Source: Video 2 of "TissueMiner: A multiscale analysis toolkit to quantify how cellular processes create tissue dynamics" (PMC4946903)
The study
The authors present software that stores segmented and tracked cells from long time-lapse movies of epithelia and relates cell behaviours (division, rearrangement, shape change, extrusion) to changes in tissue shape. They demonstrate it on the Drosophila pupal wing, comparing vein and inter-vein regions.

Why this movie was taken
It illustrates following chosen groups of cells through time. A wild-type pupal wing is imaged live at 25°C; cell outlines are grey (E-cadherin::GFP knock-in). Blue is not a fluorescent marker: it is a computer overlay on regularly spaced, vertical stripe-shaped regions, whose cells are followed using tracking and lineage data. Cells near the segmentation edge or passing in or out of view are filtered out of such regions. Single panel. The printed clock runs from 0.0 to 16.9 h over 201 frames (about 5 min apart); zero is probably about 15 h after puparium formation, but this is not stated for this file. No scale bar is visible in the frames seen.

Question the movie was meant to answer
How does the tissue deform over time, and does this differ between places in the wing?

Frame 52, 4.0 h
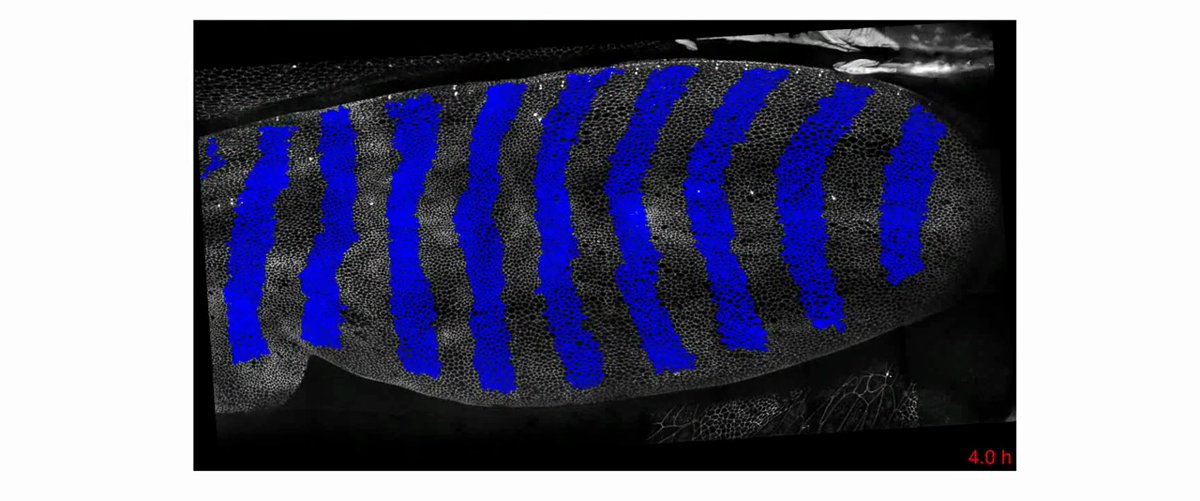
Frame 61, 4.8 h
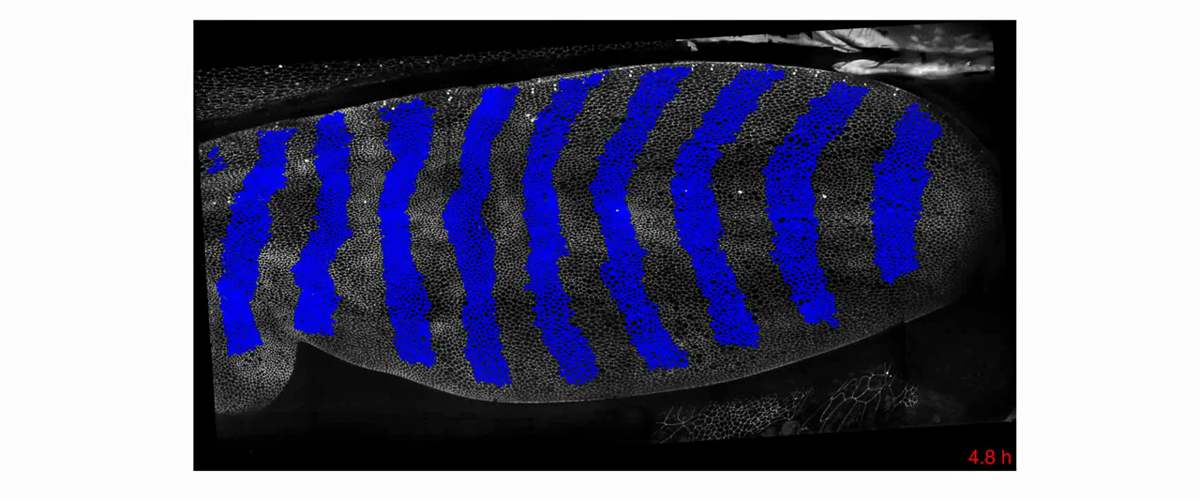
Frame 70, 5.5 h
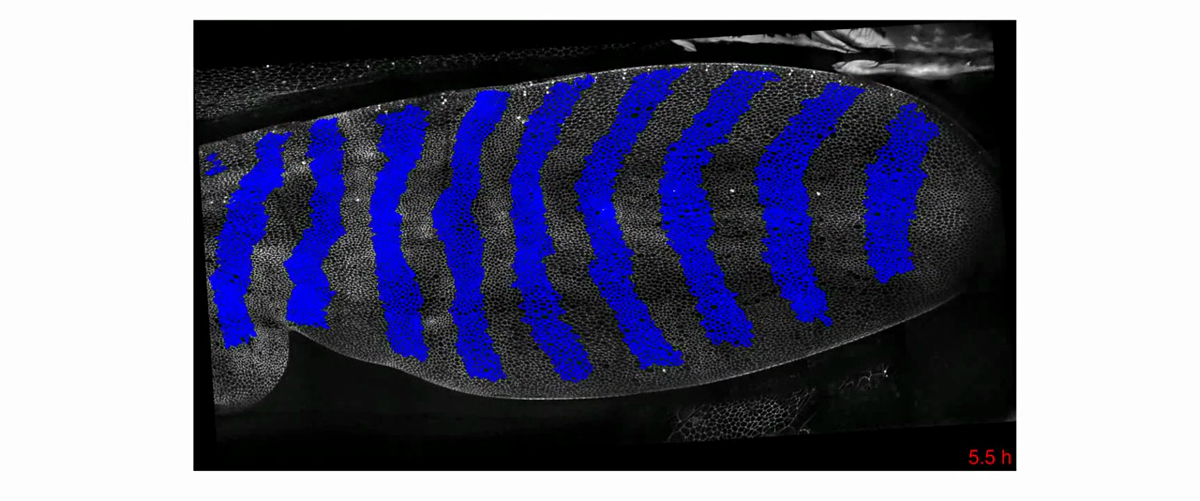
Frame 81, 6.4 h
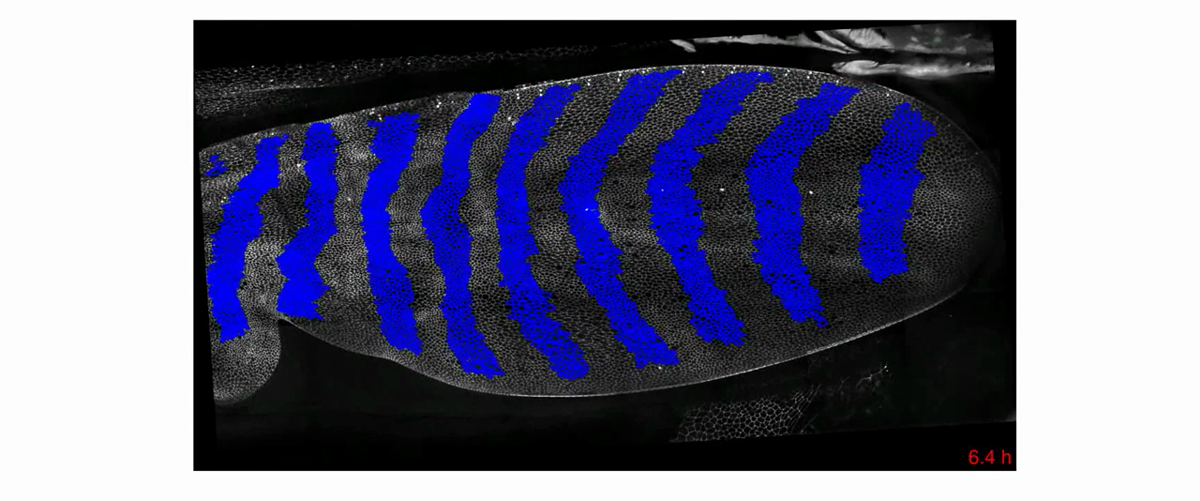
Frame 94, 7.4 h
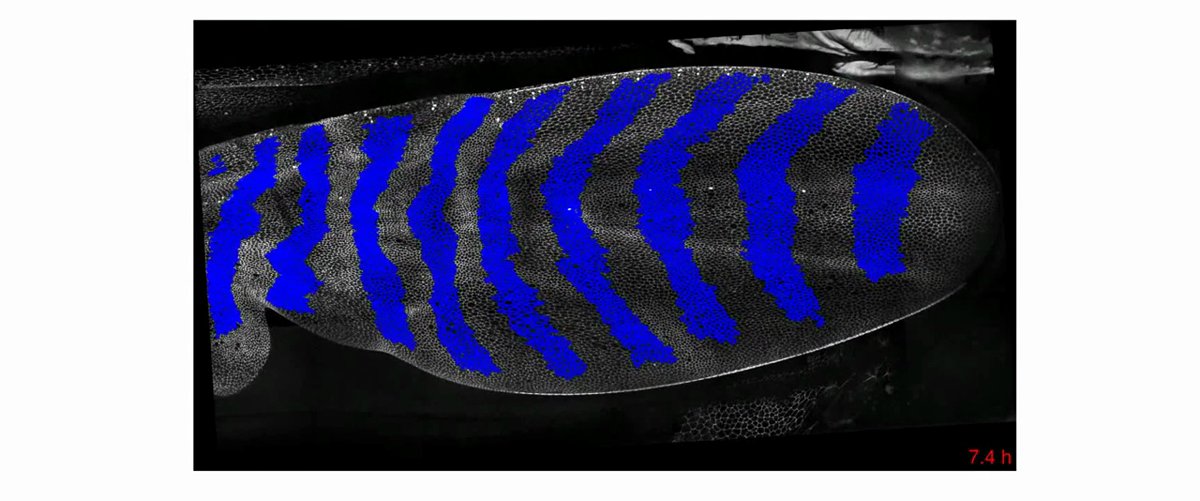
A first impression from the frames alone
Hinge loses far more projected area than its visible cells seem to. Second-to-fourth cohort spacing falls by just over half and the second cohort loses about half its anterior-posterior length, so this patch keeps roughly a quarter of its projected area (a rough product of two lengths). In the close-ups apices shrink most obviously before about 3.5 h, and later hinge cells do not look several-fold smaller, yet the patch keeps shrinking. Divisions should also have raised cell number. The missing area may go into gradual apical constriction, cell extrusion, or folding and tilting hidden by projection. If folding is large, part of the apparent hinge contraction is tissue leaving the plane.

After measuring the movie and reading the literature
Hinge area loss mostly explained by shrinking cells
In the one wing filmed, the hinge shrinks to about two-fifths of its starting projected area rather than a quarter, and the same movie coloured by cell area shows its cells shrinking about threefold, which covers most but not all of the loss; whether the rest is folding could not be tested.

As the pupal wing elongates, its base, the hinge, contracts. The first reader judged that the hinge loses more projected area than its visible cells seem to, and wondered whether tissue leaves the plane. That last point could not be tested: no height data, hinge extrusion counts or second wing are available. What can be said, for one patch in one wing, is that the contraction is real but overstated, and that most of the mismatch goes once cell sizes are read from the authors' own segmentation.

Tracing the blue cohorts, 3 of 3 in the patch shrink, to 38, 43 and 51%, and the patch keeps 42%, having stood at 75% at frame 53. Distal blade keeps its area (1.05). The quarter came from multiplying two lengths while stripes were bending into Vs.

Hinge cells do become several-fold smaller in projection. Video 4 colours the same wing by apical area; inside the patch the mean falls from 488 to 270 by frame 53 and to 170 at the end, the median from 670 to 300 to 205. Late hinge cells are under three movie pixels wide. My own counter got blade right but failed on them, so their size could not be judged by eye here.

After frame 52 the patch shrinks to 0.56 of its then area, and cell area to 0.63 (mean) or 0.68 (median): two-thirds to four-fifths of the later loss on a log scale. The rest is fewer visible cells, and this counts against a full explanation by shrinkage. Lineage colours imply that division multiplied cells 1.86-fold; area over cell size implies only 1.20-fold (mean) or about 1.35-fold (median). In blade the comparison closes to within a few percent. Means place part of this shortfall before frame 53; medians place it all later. Either way a further 19-26% goes missing late. Extrusion, lost or merged tiny cells, and creases could each contribute. The late hinge has bright creases with the smallest-looking cells, though the largest cells shrink as well. Folding is a live secondary term, not shown.

The paper states and shows that proximal hinge cells are small and plots area budgets for blade and veins, not hinge. Its predecessor measured hinge contraction, wrote the same budget for blade, and warned that most hinge cells could not be tracked consistently. Projection bias on slopes is documented in other tissues. The finding is largely ordinary, with an unresolved remainder that needs the original stacks.

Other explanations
1. Folding or tilting hides tissue. Likely some; as the dominant cause about 12%. For: bright creases across the late hinge where cells read smallest; implied number over lineage number falls from 0.80 to 0.65 (means) or from about 0.98 to 0.73 (medians) between frames 53 and 201, a late shortfall of about 19-26%. Against: large cells shrink too; all stripes in the patch remain traceable. Not excluded: no z data.

2. Extrusion. Real, about 8% as the main cause. The paper's cumulative extrusion is about -0.14 (blade) and -0.08 (veins); the hinge is not plotted. A similar amount would cover part of the late shortfall.

3. Segmentation or tracking loss of tiny hinge cells. Likely part of the shortfall: lost cells are reassigned to regions and the 2015 paper reports poor hinge tracking. Merged cells would also make true shrinkage larger than measured.

4. Geometry of the two-length estimate. Shown: it yields roughly a quarter to a third where traced area is 0.42.

5. Tissue leaving the frame at left. Affects cohort 1; little for cohorts 2-4 until the last frames.

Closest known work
PMC4574473 (Etournay 2015; opened by passages) is nearest. Same: hinge contraction known; observed hinge area contraction measured and imposed in the model; equation 1 is the same area budget, applied to the blade; z-stacks projected. Differs: most hinge cells called too small and elongated to track consistently; no slope or fold correction in the passages read. Left as new: only a rough hinge budget for one wing and its unexplained shortfall.

PMC4946903 (source; opened). Same: small hinge apices shown in the same wing. Differs: no hinge budget.

PMC8254216 (LocalZProjector/DeProj; opened by passages). Same: projection under-measures area by about 1-cos(slope). Differs: notum, quail and zebrafish, not pupal hinge.

PMC7617321 (opened by passages). Hinge contraction and distal blade; no hinge area budget in the passages read.

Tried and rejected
The first cohort tracker and first cell counter returned nothing, probably out of time; both were rewritten. Counting cells in the grey gaps worked in blade but saturated in late hinge; taken at face value its hinge numbers (gap 2-3 cell area ratio 0.89, gap 3-4 0.51) go against strong shrinkage, but they contradict the segmented areas and are below the file's resolution, so they are not used as evidence either way. Height times midline spacing was rejected for traced areas. The unfiltered colour inversion was repeated with median filtering; mean-area ratios were unchanged at 0.35, but mean and median disagree on how much shortfall is early, so both are reported.

